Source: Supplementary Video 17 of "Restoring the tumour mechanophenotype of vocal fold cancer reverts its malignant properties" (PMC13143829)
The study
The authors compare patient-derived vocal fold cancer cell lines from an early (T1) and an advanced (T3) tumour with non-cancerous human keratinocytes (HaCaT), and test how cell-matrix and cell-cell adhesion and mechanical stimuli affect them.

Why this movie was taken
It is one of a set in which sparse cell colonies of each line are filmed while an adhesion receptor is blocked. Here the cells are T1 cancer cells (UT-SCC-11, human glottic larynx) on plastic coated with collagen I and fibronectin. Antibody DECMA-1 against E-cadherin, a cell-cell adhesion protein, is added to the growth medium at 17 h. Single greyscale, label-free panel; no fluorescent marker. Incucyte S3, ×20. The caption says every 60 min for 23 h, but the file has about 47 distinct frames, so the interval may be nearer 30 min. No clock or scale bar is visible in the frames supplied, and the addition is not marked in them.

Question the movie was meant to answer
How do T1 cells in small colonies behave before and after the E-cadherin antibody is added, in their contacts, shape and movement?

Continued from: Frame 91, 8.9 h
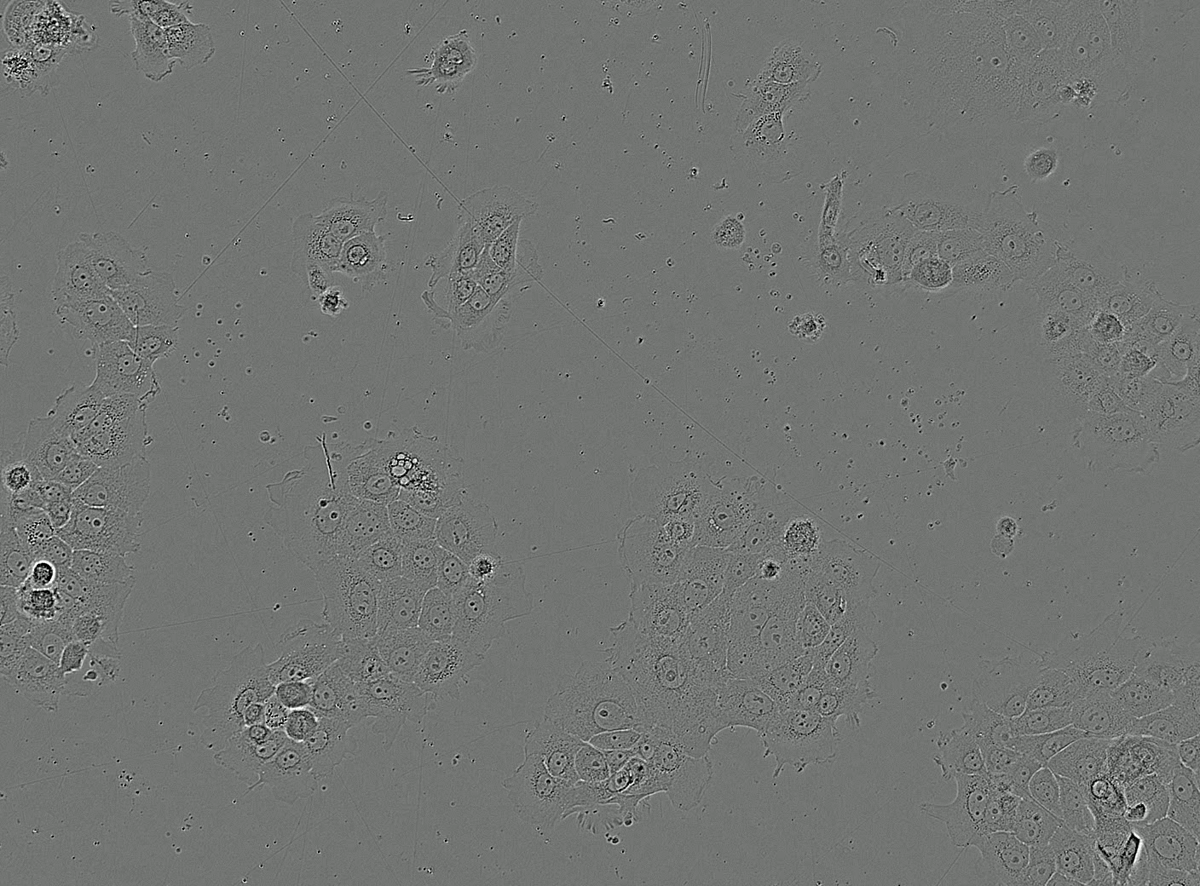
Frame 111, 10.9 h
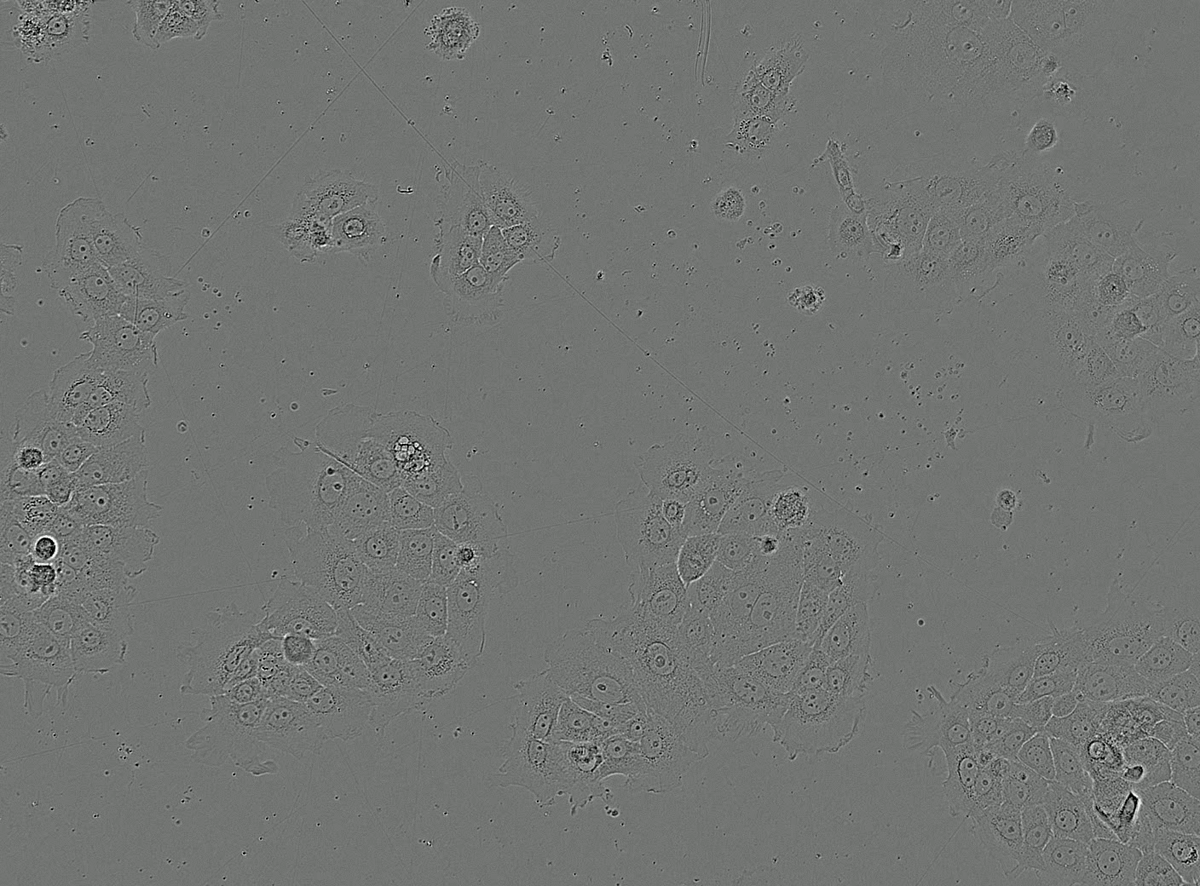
Re-spreading dominates this interval, so the T1 islands become flatter without losing cohesion. In the small lower-left island, most of the thick cells have flattened by 9.9 h, leaving one compact cell anchored to neighbours by taut borders. This suggests that tension has eased, some divisions have finished, or both. At the left colony's lower rim, two flat cells with separate nuclei and broad lamellae had replaced the pair of thick cells by 9.9 h, so that pair were daughters. Along the right-hand colony, a cell that was round at 8.9 h had also given way to flat cells, probably two, in line with division. The contact between the lower-left and left-central islands has become a continuous sheet.

In the central island, contraction passes from cell to cell: one interior cell was drawn into an oval at 9.9 h and has flattened, while its neighbour above is oval now. Both stay joined to the sheet, which argues for transient tension rather than mitosis. The four-cell group has rearranged into a more branched shape, still connected. The granular cluster now abuts the triangular colony, through capture or simple drift. In the left colony, one smooth ball persists above the granular remains of its partner.

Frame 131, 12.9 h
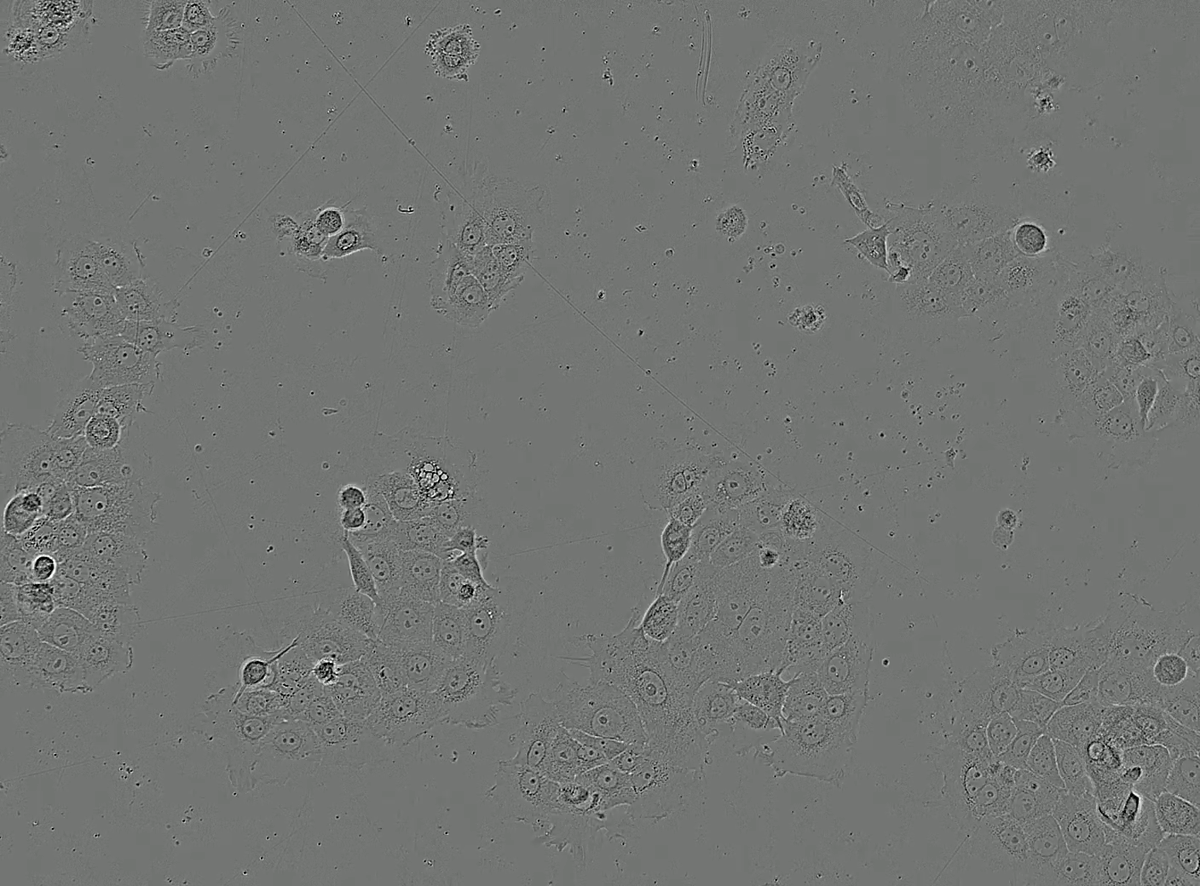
The T1 islands swing back from re-spreading to contraction, so the flattening at 10.9 h was transient, and this is still before the antibody. In the left-central colony, a broad rim cell pulled in its lamella by 11.9 h, becoming a thick oval with a thin tether to its neighbour. Two compact, touching bodies now occupy that site, which favours mitosis. The tapered cell below and another rim cell with a long, thin process look more like contraction under tension, with adhesions released unevenly.

The central island's second oval interior cell had flattened by 11.9 h without dividing. Two cells on its left margin have since narrowed, and a lower-rim cell that contracted by 11.9 h is now spiky, all still joined to the sheet. Newly rounded cells in the left, triangular, right-hand and lower-right colonies may be entering mitosis.

Two cells instead look to be dying. The lower-left island's long-compact cell has shrunk into a dense, fringed ball inside the sheet. A single cell near the right-hand colony shrank to a dense ball, then became granular and fringed, though re-spreading remains possible.

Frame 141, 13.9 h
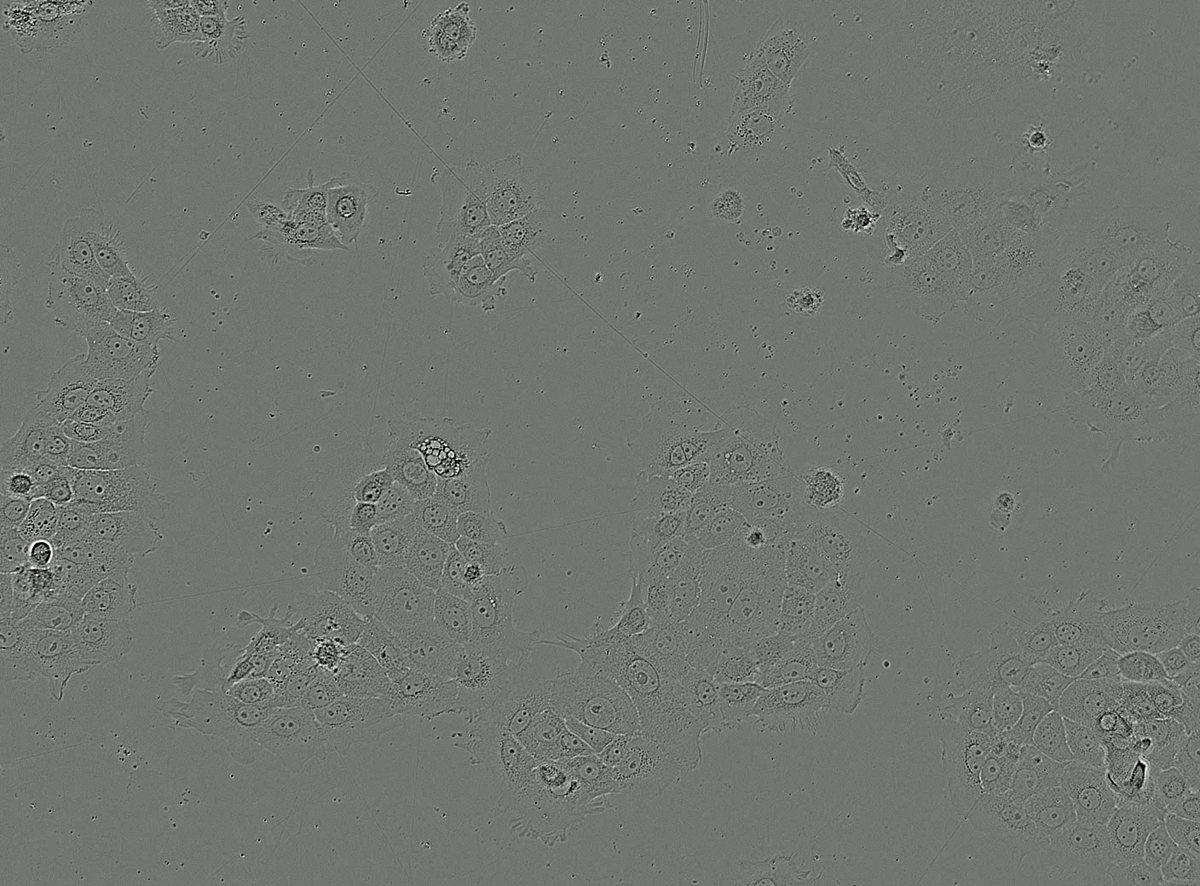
Re-spreading and completed divisions dominate again, so the contraction seen at 12.9 h was another reversible swing, with no sign that junctions had failed. In the left-central colony, the two touching bodies have begun to flatten into adjacent cells along the rim, strengthening the mitosis reading. The tapered cell below has merged into the sheet, and the cell with the long process now bears a broad, ragged lamella, probably as tension fell and integrin adhesions re-formed.

In the left colony, two small flat cells replace the rounded cell, as expected after division. Smaller cells at the lower-right site also suggest division, while the triangular and right-hand colonies' rounded cells have flattened with less certain fates. The central island's narrowed margin cells and spiky rim cell have re-spread beside their neighbours.

Death also continues before treatment. The dense ball in the lower-left island has become granular and blebby, yet its neighbours have closed around it, so the sheet tolerates the loss. Beside the right-hand colony, an angular cell has been replaced by a granular, blebby cluster. The fringed single cell nearby remains unspread, making its recovery less likely.

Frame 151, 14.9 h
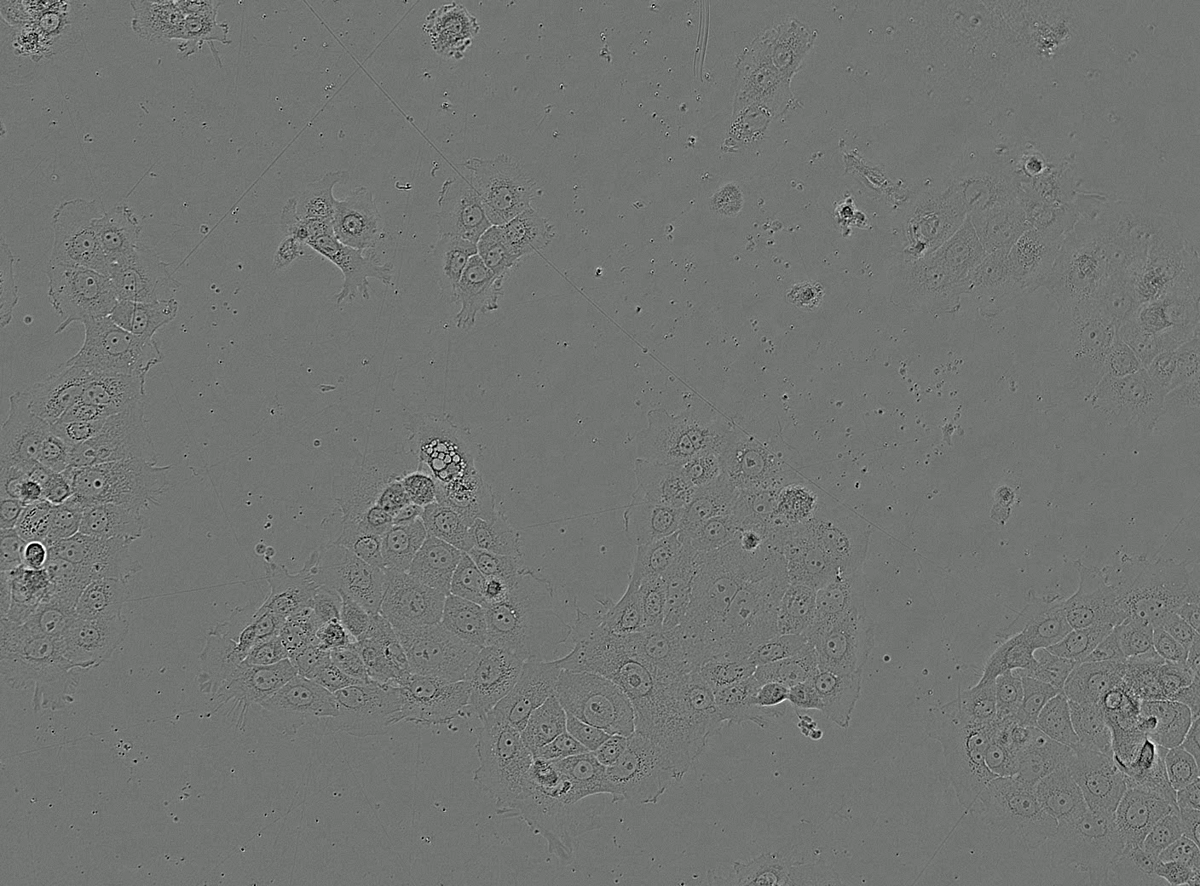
Contraction and re-spreading keep alternating while the T1 islands stay joined, so this last stretch before the antibody still gives a cohesive but mechanically restless baseline. At the central island's lower right rim, a broad, fringed cell has been replaced by two compact, touching bodies drawn tight along the margin. Their thickening and smooth, concave edge suggest actomyosin contraction, though division could have produced the pair. A vesicle cluster has appeared just outside them, either shed from a dying cell or drifted in. Beside the vacuolated cell, rim cells, probably including the recent daughters, have become rounder again.

In the lower-right colony, a rim cell has stretched into a thick, taut arc that probably carries edge tension between its neighbours. Conversely, the four-cell and triangular groups have each extended a broad lamella without separating, while the right-hand colony has withdrawn a thin process from its lower edge.

The granular ball beside the central island now overlaps its margin, but it has not spread, so this is contact rather than clear reintegration. In the left colony, one smooth ball still sits beside its partner's granular remains.

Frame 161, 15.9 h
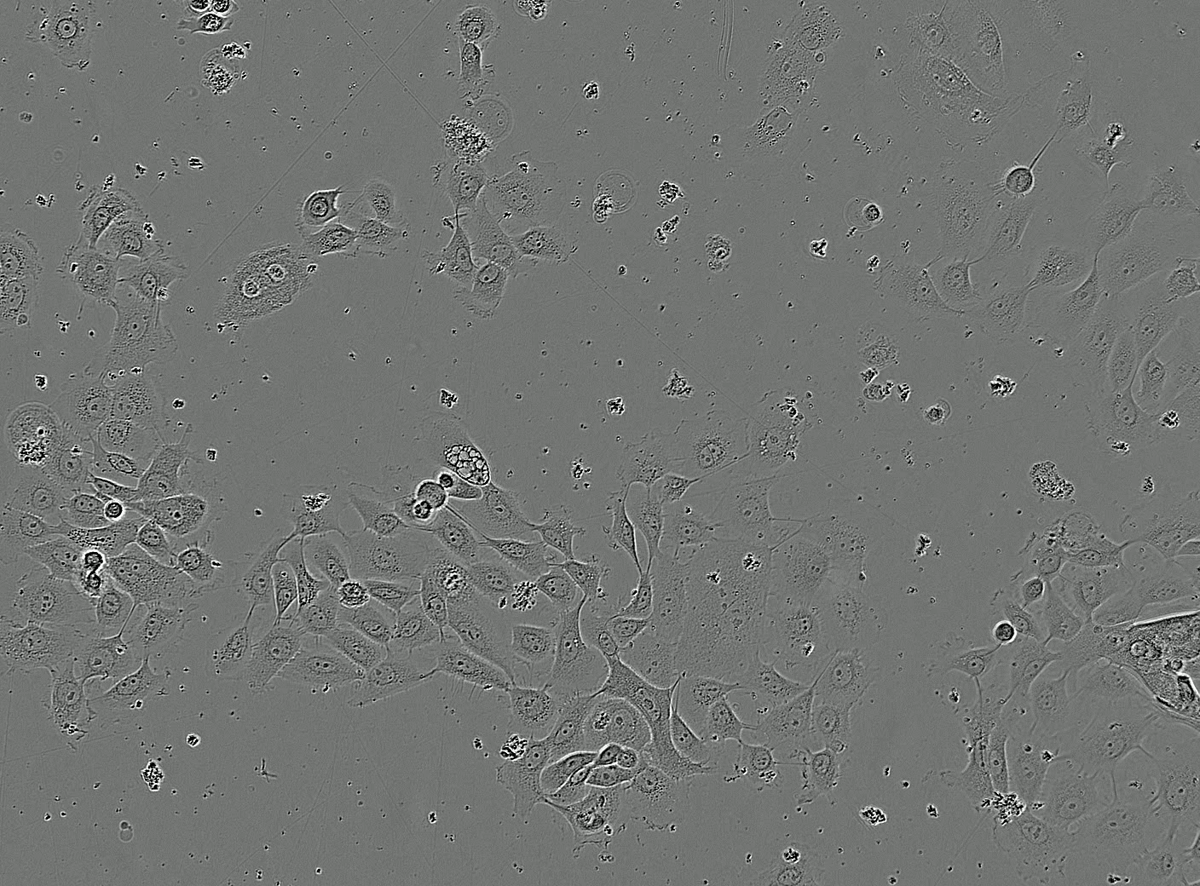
The T1 islands lose cell-cell cohesion between one image and the next, the first change that the earlier contraction cycles do not explain. In the left, left-central and central colonies, broad continuous borders give way to gaps, and many polygonal cells become narrow or angular, joined by pointed contacts or thin tethers. The upper-right sheet has also opened, with one rounded cell held by a long process. Most cells remain spread, so matrix adhesion largely persists while junctions fail; actomyosin tension probably pulls weakened contacts apart.

This is what blocking E-cadherin with DECMA-1 would be expected to do. The movie holds one image per hour and this is the seventeenth, so it is probably the first after the 17 h addition. In the companion movie of T1 colonies given an integrin antibody at the same step, cells stay polygonal and joined, so handling alone is a poor explanation. Every colony movie changes most here, so the true gap may exceed an hour and the speed should not be over-read.

Loss is incomplete: a compact nest at the central island's base stays tightly joined. Granular clumps rise several-fold, even on bare substrate, as in the other DECMA-1 movies but not the integrin one. Many therefore probably arrived with the addition rather than from dying cells.

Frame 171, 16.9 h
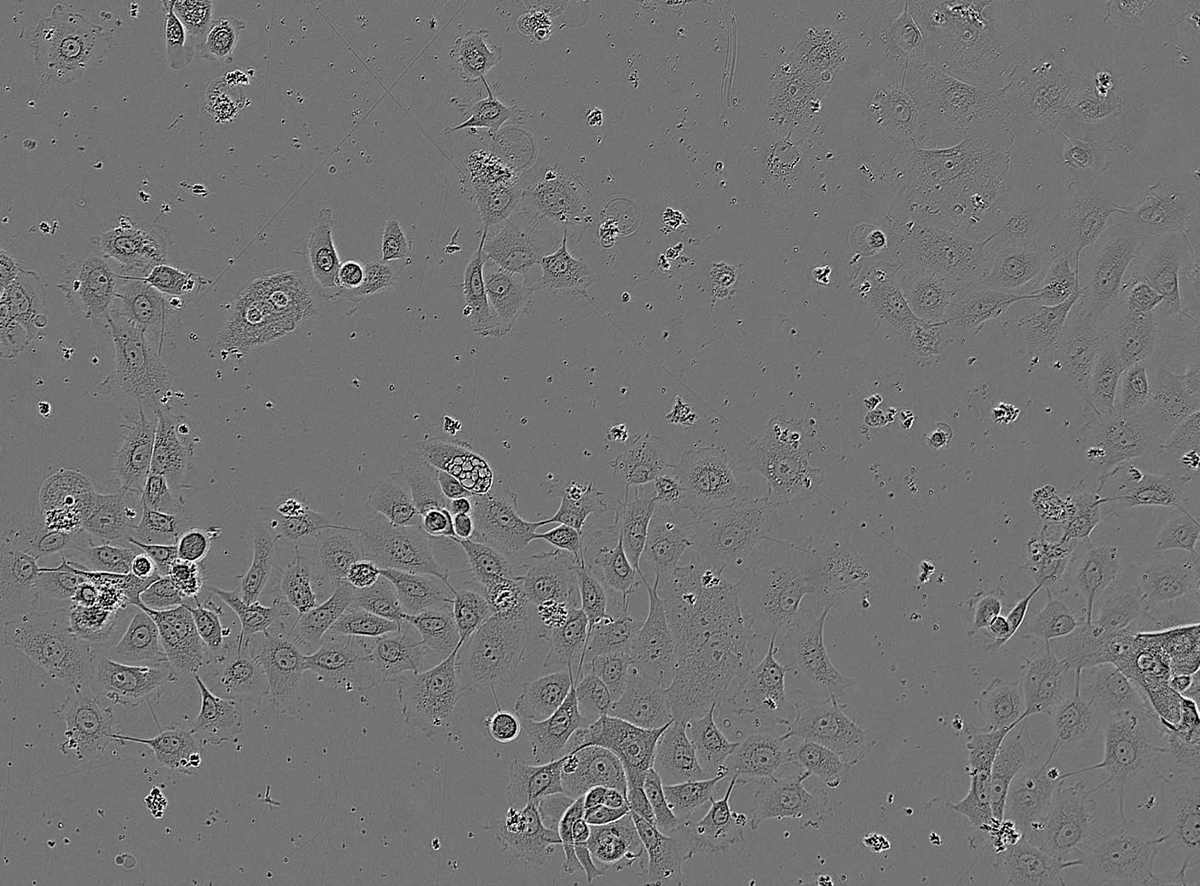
The T1 cells stay loosely joined and become more elongated, so the loosening seen at 15.9 h is sustained but has not become full dispersal. In the upper part of the left colony, neighbouring cells narrow and pull apart along a straight cleft. Others there hold on by thin tethers, and in the triangular colony one member now sits apart. Tension on weakened junctions probably drives this, with matrix adhesion supporting the still-spread cells.

Rounding also increases. A ball and a blebby granular cell appear at the left colony's rim, another ball lies among the triangular colony's cells, and another hangs by a fine thread below the central island; mitosis or lost adhesion could explain the smooth ones. In the left colony, a coarse granular mass now covers the site of the long-rounded ball and its broken-up partner, so that ball is more likely dying than re-spreading.

The upper-right tethered ball is gone, with flat cells there, so it probably re-spread. The compact nest and many central contacts persist. If the addition came just before the 15.9 h image, this is the second hour under DECMA-1, and loss of cohesion has outlasted any brief disturbance from handling.

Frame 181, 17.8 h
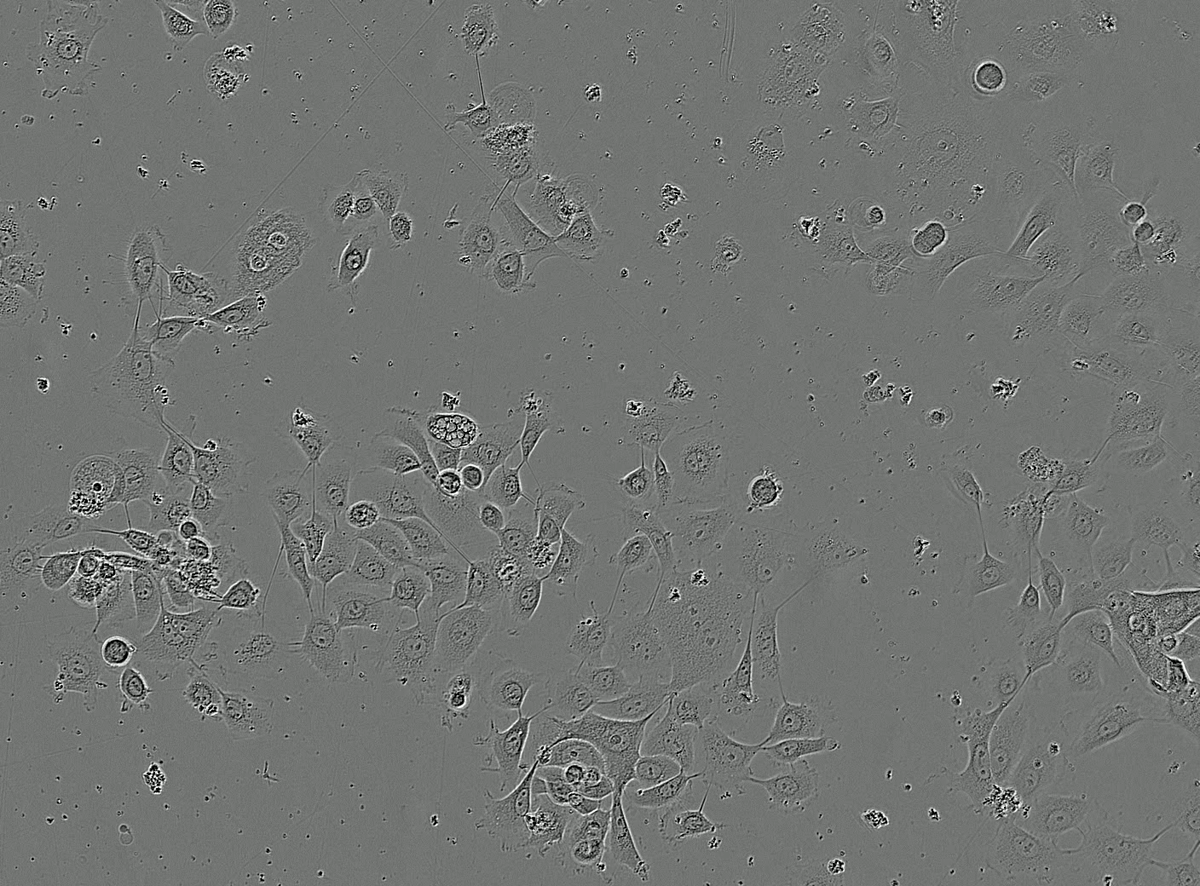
The T1 cells remain loosely joined and keep elongating, so the colonies are loosening into networks rather than scattering outright. Along the left colony's upper arm, cells have drawn apart into narrow bodies linked by long tethers and pointed contacts. At the central island's left margin, thin processes now bridge widening gaps. These tethers probably form as cells crawl and contract while residual junctions hold. Broad bodies and ragged lamellae show that matrix grip mostly survives. Contact can also be regained: two cells, probably the pair once split by the straight cleft, now lie side by side.

The compact nest still holds together, through remaining E-cadherin, other adhesions, or poor antibody access. New rounded cells appear in the upper-right sheet and below the left colony, from mitosis or lost grip. In the triangular colony, small cells replace the ball, suggesting division, while an elongated neighbour stands apart.

Although the label now passes 17 h, no second abrupt change occurred, so the 15.9 h loosening remains the likeliest antibody response, with the labels running early.

